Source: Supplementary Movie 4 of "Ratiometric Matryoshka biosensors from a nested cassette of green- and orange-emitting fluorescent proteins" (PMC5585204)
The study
The authors build sensors in which an orange reference fluorescent protein is nested inside a green reporter protein, and test them in purified form, yeast, human cells and plants. One of them, MatryoshCaMP6s, is a calcium sensor.

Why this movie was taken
It is the transmitted-light (brightfield) companion to fluorescence movies of an Arabidopsis seedling expressing MatryoshCaMP6s under the UBQ10 promoter (rdr6-11 silencing mutant background). A lateral root is filmed in liquid medium under a cover slip on a confocal microscope. NaCl in medium was added at 147 s (estimated final concentration about 50 mM). This is one panel, a single optical plane, in greyscale; no fluorescence is shown, so calcium cannot be read from it. Elapsed time is printed at upper left, from 0 to 360 s over 84 frames (about 4.3 s apart, worked out from these numbers). Scale bar, upper right, 50 µm.

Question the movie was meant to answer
The paper states none for this view alone; as a companion, what do the root and its position look like before and after the salt is added?

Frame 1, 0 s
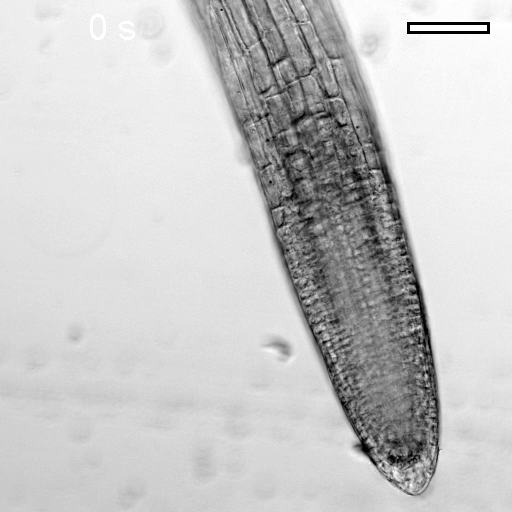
This lateral root grows by dividing cells near its tip and then inflating their daughters. Small, dense cells are stacked in files through the meristem behind the tip. Roughly 200-250 µm back, the files give way to longer, clearer cells with distinct cross walls, where expanding vacuoles probably replace dense cytoplasm as elongation begins. The root cap covers the apex; the dark, grainy cluster just behind its clear outermost cells is probably the columella, whose starch-filled amyloplasts sense gravity.

Turgor pressing against the walls drives elongation and keeps the organ stiff. The coming NaCl challenges this in two ways: it lowers the water potential outside, drawing water from the cells, and it brings in sodium. In other Arabidopsis work salt raises cytosolic calcium in roots, but the delay varies with cell type and set-up, to more than 10 min in one study of a UBQ10-driven sensor (PMC7503278). MatryoshCaMP6s reports calcium in the companion movies; this view can show only form and position. About 50 mM NaCl adds roughly 0.25 MPa of osmotic pressure, typically less than root-cell turgor, so I would expect slight shrinkage or movement rather than widespread plasmolysis.

For now the root is unsalted and looks intact and turgid: its outline is smooth, its walls are straight, and no protoplasts have visibly pulled away from them.

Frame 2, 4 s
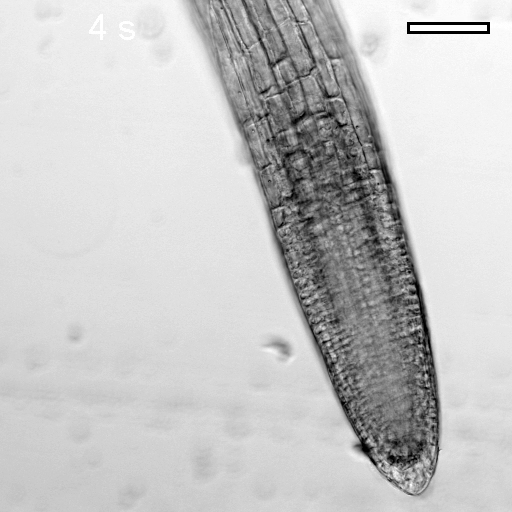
The root holds its form and position over these four seconds, with tip, flanks and cross walls unmoved. Elongation is not excluded: at the few micrometres per minute or less usual for Arabidopsis roots, the tip would advance only a fraction of a micrometre, around the limit of one pixel here.

The cytoplasm is probably less still than the walls. In an outer cell where the meristem gives way to elongating cells, a dark granule pales to a faint ring almost in place, and a few other specks shift or fade while the walls around them stay sharp. The likeliest cause is small organelles drifting through the focal plane in the thin cytoplasm around the vacuole, carried by actomyosin streaming or by Brownian motion; two frames cannot separate these. This motion precedes the salt, so similar flicker later should not be read as a response to it.

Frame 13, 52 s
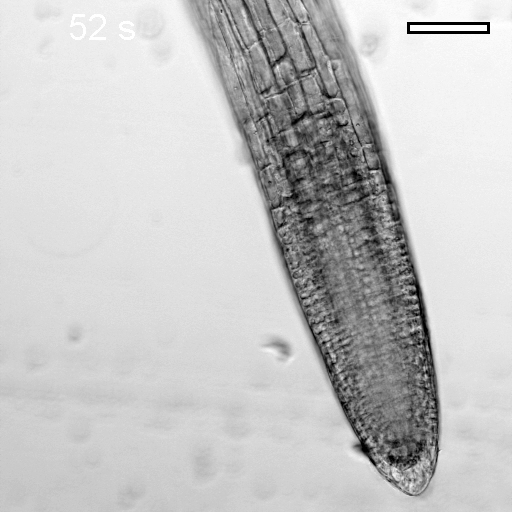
The unsalted root keeps its shape, but its shootward part probably tilts, rolls or settles slightly relative to the focal plane. The apex and columella stay in place, while around the meristem-elongation transition some walls fade as others sharpen, and rounded cell corners emerge along one flank. This builds up gradually over several frames. Because the tip end stays fixed, the cause is more likely a small turn or lift of the root than a refocus of the whole view, though a little focus drift is possible. Cells are unlikely to have rebuilt their walls within 48 s. The rounded outlines precede the salt, so they should not be read as plasmolysis.

The tip advances by no more than about a pixel or two, so any growth in this plane is below roughly 1 µm per minute. Slow elongation, or growth bending the root out of plane, would both fit. Granules keep shifting and fading in the outer cells, as before.

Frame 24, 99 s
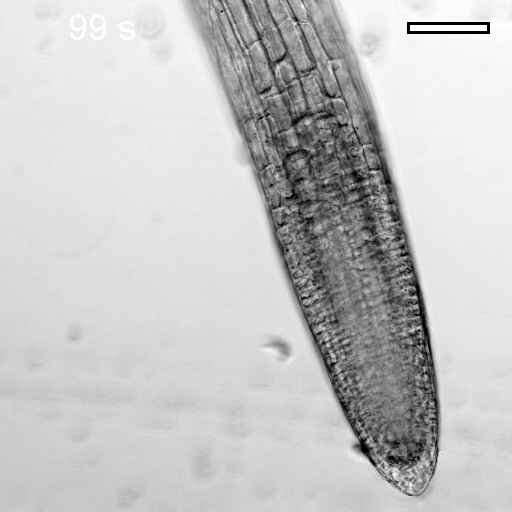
The unsalted root keeps its length and outline, while the plane through it continues to shift slowly. Around the meristem-elongation transition, a curved row of cell ends gradually gains contrast and the rounded ends of elongating cells shootward of it become clearer, but their cross walls hardly move. This is the same slow drift as before, so cells are probably not changing shape. The cap now also looks more mottled and the files in the meristem's core less distinct, which weakens my earlier argument that only the shootward part tilts: the whole root may be settling slightly, or the focus drifting.

The tip still shows no clear advance, so by 99 s growth in this plane is probably below about 0.5 µm per minute. Slow elongation under the cover slip, or growth out of plane, remains possible. Granules still appear and vanish in outer cells, consistent with ongoing organelle motion. The flanks have not narrowed, giving no sign of water loss before the salt arrives.

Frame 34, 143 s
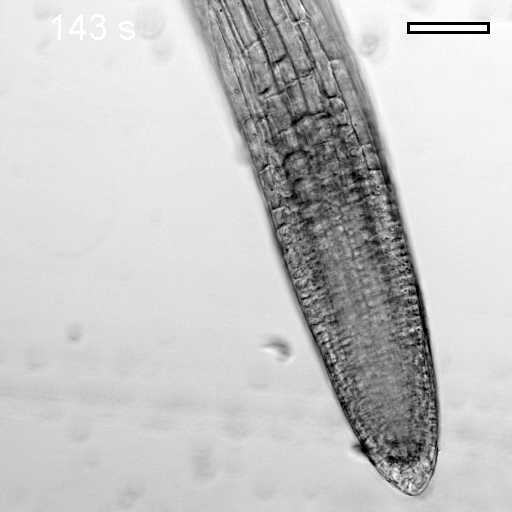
The root reaches the eve of salt addition still turgid and nearly stationary, but in the last frame it begins to move. Up to 138 s its flanks, tip and elongating cells keep their positions, and the tip has gained no more than about half a micrometre, so growth in this plane is probably below about 0.3 µm per minute. Confinement or handling may be slowing elongation, but growth out of plane is still possible.

At 143 s the elongating cells have shifted sideways by about 0.6 µm within one frame, while the tip and a speck outside the root have hardly moved. This is one frame before the marked addition. Early liquid flow, handling of the slide or a mark rounded to the next frame could each explain it; so small a sideways step is no evidence of water loss.

The optical section keeps drifting through the tissue. Around the meristem-elongation transition, a rounded profile about 10 µm across gradually emerges beside one flank, while the curved row of cell ends loses continuity. Cross walls nearby barely move, so a different depth of the same cells explains this better than swelling or shrinkage. The profile could be a cell end or a nucleus.

A convincing osmotic response would need shortening or narrowing of the root, or retreating protoplasts.

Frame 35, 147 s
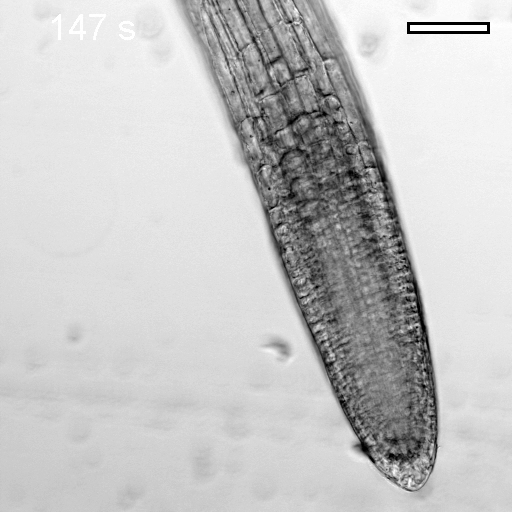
The root moves abruptly in the frame marked for salt addition, extending the small shift of the frame before. The elongating cells swing sideways by about 3 µm, the meristem-elongation transition by about 2 µm and the apex hardly at all, so the root pivots near its tip. The tip also retreats shootward by 2-3 µm. Specks outside the root stay put, so the root itself has moved.

Liquid flowing under the cover slip is probably the main cause, since it can push a tethered root within one frame. The meristem slides shootward almost as a unit, by about 1.5 µm, without measurable shortening of its own. The elongating cells behind it shorten by roughly 2% and the tip moves about 1 µm further than the meristem, so rapid water loss may already be shortening the two ends, though a slight tilt could mimic this. The root has not narrowed: its width stays the same to within about 0.5 µm.

No protoplasts have clearly left their walls, so plasmolysis is not evident. If water loss contributes, shortening should persist or deepen; a purely mechanical push may instead relax.

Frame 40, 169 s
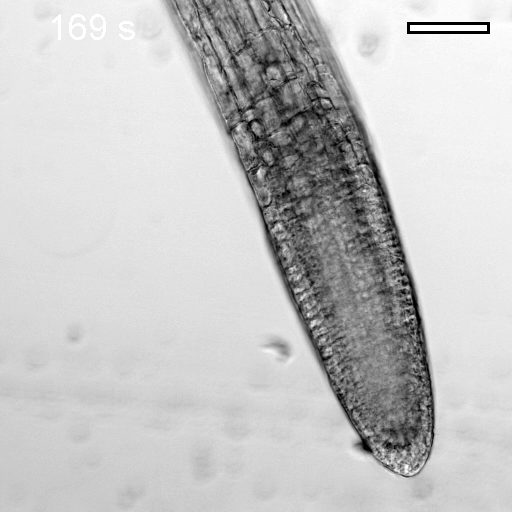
The root is shortening steadily, so water loss now explains its retreat better than a push by flowing liquid. The tip withdraws another 8 µm or so in 22 s, fastest at first, while the meristem-elongation transition moves only 1-2 µm along the axis. The tip half is now about 3.5% shorter than before the salt. The cap stays sharp, which argues against the steep out-of-plane tilt needed to mimic this.

The likely process is osmotic: as NaCl draws water out, turgor falls and elastically stretched walls recoil lengthwise, with no need for growth to reverse. The recoil is uneven. Cells around the transition and in the cap and columella have already shortened by roughly 5-7%, but the middle of the meristem by only 1-3%. Salt may reach the ends first, or their vacuolated cells may give up water sooner. The root does not narrow.

The elongating cells swing sideways by another 5 µm, mostly before 160 s, and the apex by about 2 µm. Flow or unequal shrinkage could bend the root so. Rounded profiles sharpen in outer cells at the transition, as the first retreating protoplasts would, but a changed optical section could do the same, so plasmolysis is not yet proven.

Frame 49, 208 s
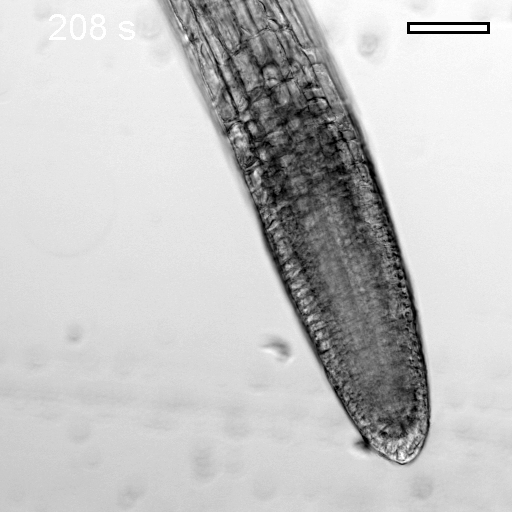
The root keeps losing length, but more slowly, as expected if water loss is easing toward osmotic balance. The tip retreats another 7-8 µm in 39 s, about half the earlier rate, while cells at the meristem-elongation transition move about 1 µm along the axis. The middle of the meristem, which lagged, now shortens by roughly 3% in this interval, so shrinkage has spread through the whole tip half and totals about 7% since the salt. That is more than I first expected. Walls of dividing cells may be very extensible, or local NaCl may have exceeded 50 mM. Tilt alone would need about 20°, yet the cap stays sharp.

The meristem core darkens by more than a tenth only now, as its own shortening gets under way, while the medium keeps its brightness. Concentrated cytoplasm would scatter more light, though focal shift may contribute. The cap shortens into a blunter point with its internal walls more streaked, as shrinking cells could crumple it.

Among outer cells at the transition, dark lines multiply where two neighbours met at one cross wall. The companion reporter movie shows a gap of about 2 µm opening between their cytoplasms by this time, so the protoplasts have probably begun to pull back from that wall.

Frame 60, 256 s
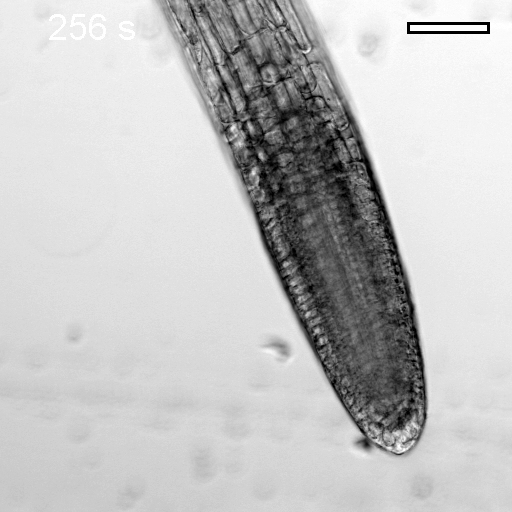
Outer elongating cells are now plasmolysing, so at least these cells have lost their turgor. Near one flank, the long cell at the meristem-elongation transition ends in a smooth, convex outline, about 5 µm short of the next cell, although before the salt the two met at a single cross wall. A second gap of about 7 µm separates its other end from the rounded end of the cell shootward. The side walls run on across the gaps, as expected when a protoplast rounds up inside its wall. Such convex ends are one of the two standard forms of plasmolysis (PMC4844282). The optical section has also shifted, so not every rounded profile need be a retreating protoplast. Local salt may have exceeded 50 mM, or these cells may have had low turgor.

The whole tip half still shortens, ever more slowly. The tip withdraws another 5-6 µm in 48 s, past external particles that stay put, while the transition moves about 1 µm along the axis, so total shortening reaches about 9%. Nothing re-extends, so a mechanical push that relaxes is unlikely, and turgor recovery is not apparent.

Rounded cell profiles emerge in the cap, and the columella's dark band becomes patchier, probably because shrinking cells crumple or round up. The meristem core darkens further, as crowded cytoplasm might.

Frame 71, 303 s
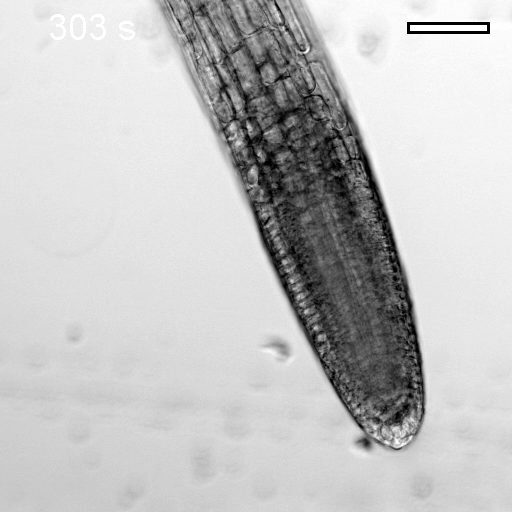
The tip half of the root is still losing length, but the process is fading, consistent with its cells nearing osmotic balance with the salty medium. The tip withdraws another 3-4 µm in 47 s, little more than half the previous rate, past a particle that stays beside it. The transition zone moves about 1 µm along the axis, and total shortening approaches 10%. With no re-extension, any solute uptake that might rebuild turgor has not yet restored length. The root still does not narrow: at the same distance from the tip, its width is unchanged.

The plasmolysed protoplasts near one flank hold their shape. The long cell at the transition shows a crisper, rounded end, still several micrometres short of its neighbour, and the cell shootward of it keeps its own rounded end and gap. Gaps that neither close nor clearly widen over 47 s suggest these protoplasts have nearly finished losing water. A round profile in the middle of the tissue becomes angular and the meristem's outer cell file sharpens, so the optical section is still shifting and the plasmolysis cannot be extended to every cell with a curved outline.

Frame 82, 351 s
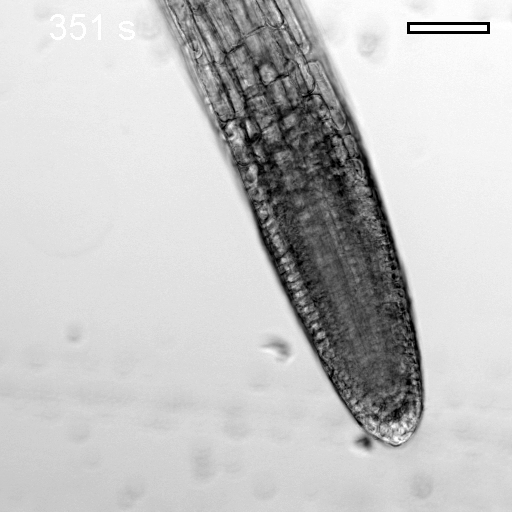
The root tip is nearing its new, shorter length, probably because most of the water that the salt will draw out has already left its cells. The tip withdraws only about 2 µm in 48 s, while the transition zone moves less than 1 µm along the axis. Total shortening is just over 10%. This slowing fits an approach to osmotic balance, and no re-extension is visible some 200 s after the salt.

The plasmolysis near one flank persists. The long cell at the transition now shows a nearly complete protoplast outline, its rounded end in place and still separated from the next cell by a clear gap. A smaller rounded outline beside it fades at the same time. That one has probably left the focal plane, so gaps and continuous walls, rather than curved outlines alone, are the evidence that protoplasts have retreated.

For the companion movies, shrinkage and movement could change fluorescence intensity without calcium changing. MatryoshCaMP6s's nested orange reference should help correct for this.

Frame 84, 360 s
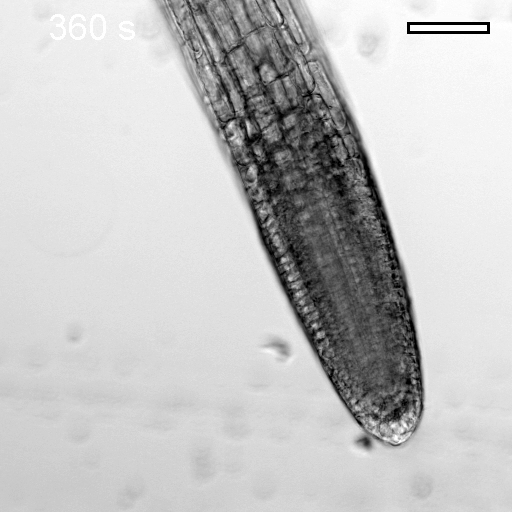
The root ends the movie at its new, shorter length, close to osmotic balance with the salty medium. Over these last 9 s the tip withdraws by less than about 0.5 µm, while the transition zone and both flanks hold still. That is what the slowing retreat predicted, but it is too small to tell whether water loss has stopped. About 210 s after the salt, the tip half has not re-extended, so any ion uptake or solute synthesis that could rebuild turgor has yet to restore length.

Near one flank at the transition, the long cell's protoplast keeps its rounded end and the clear gap that separates it from the next cell. Nothing shows it re-expanding, so plasmolysis of these outer cells has not begun to reverse. Most cells of the meristem show no such gap in this plane, so elastic shrinkage across the tip half with plasmolysis in some outer cells is the best reading. The smooth, rounded protoplasts suggest membranes that still hold water and solutes, though viability was not tested.

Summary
Turgor stretches the walls of a growing root, so its length depends partly on the water potential outside its cells. Until 138 s the unsalted root kept its outline, with tip growth below about 0.3 µm per minute, while the optical section drifted slowly. A small sideways step at 143 s came one frame before the marked addition.

At 147 s, when NaCl was added, the root shifted abruptly, probably pushed partly by flowing liquid. The tip then withdrew along the root axis, fastest before 169 s and progressively slower, reaching about 30 µm in all. Cells at the meristem-elongation transition moved about 10 µm sideways and 6-8 µm along the axis, so the tip half shortened by roughly 10-11%. Tilt alone would need about 27°, which the sharp cap argues against.

The likely mechanism is water leaving the cells, turgor falling and stretched walls recoiling. In some outer elongating cells it went further: by 256 s their protoplasts had rounded up and left gaps of about 5-7 µm at the cell ends. By 360 s there was no re-extension.

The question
The movie clearly answers what the root's form and position look like, and partly why they change. From 0 to 138 s (see 0 and 99 s) the root is smooth, intact and nearly stationary, apart from drift in depth. From 143-147 s it moves: by 169 s the shootward part has swung sideways and the tip has retreated, and by 256 and 360 s the tip half is shorter and some outer cells are plasmolysed. Specks outside the root stay put, so the stage did not move.

Osmotic shrinkage is the best reading, supported by the plasmolysis, but there is no medium-only control and only one root and optical plane. Calcium cannot be read here, and movement and shrinkage could affect companion fluorescence. Plasmolysis of some cells suggests that the local salt may have exceeded the estimated 50 mM, or that those cells had low turgor.

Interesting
Shortening does not spread evenly. By 169 s the transition and the cap with its columella have shortened by about 5-7% and the middle of the meristem by only 1-3%; it catches up later, by 208 s and after. In the companion ratio movie, calcium also rises first in the elongating cells and near the tip, around 156-160 s, and about 10-20 s later in the meristem between them. Arrival of salt at the ends first could set both orders, or water loss itself could trigger calcium entry. I am fairly sure of the order, not of its cause. Iso-osmotic sorbitol with a tracer dye in the medium would separate these.

The tip half shortens by about 10% while its width changes by no more than about 2%. Its walls may recoil more lengthwise than around the girth, as transverse cellulose would allow. I am fairly sure of both measurements in this plane, less of the mechanism. Volumetric imaging of membrane-labelled roots in NaCl, iso-osmotic sorbitol and medium alone would test it.

The meristem core looks about a third darker at 256 and 360 s than at 0 s, while the surrounding medium does not. It darkens only after 169 s, when the core itself starts to shorten. Water loss may concentrate cytoplasm and increase scattering. Confidence is moderate, because depth also changed. Quantitative phase imaging could test this.

The retreat slows over minutes, its rate roughly halving every 45-50 s. Either water permeability or salt arrival under the cover slip could set this pace. I am confident of the slowing, not its cause. Comparing wild type with aquaporin mutants under controlled perfusion would distinguish them; a longer recording would show whether turgor recovers and the plasmolysed cells refill.

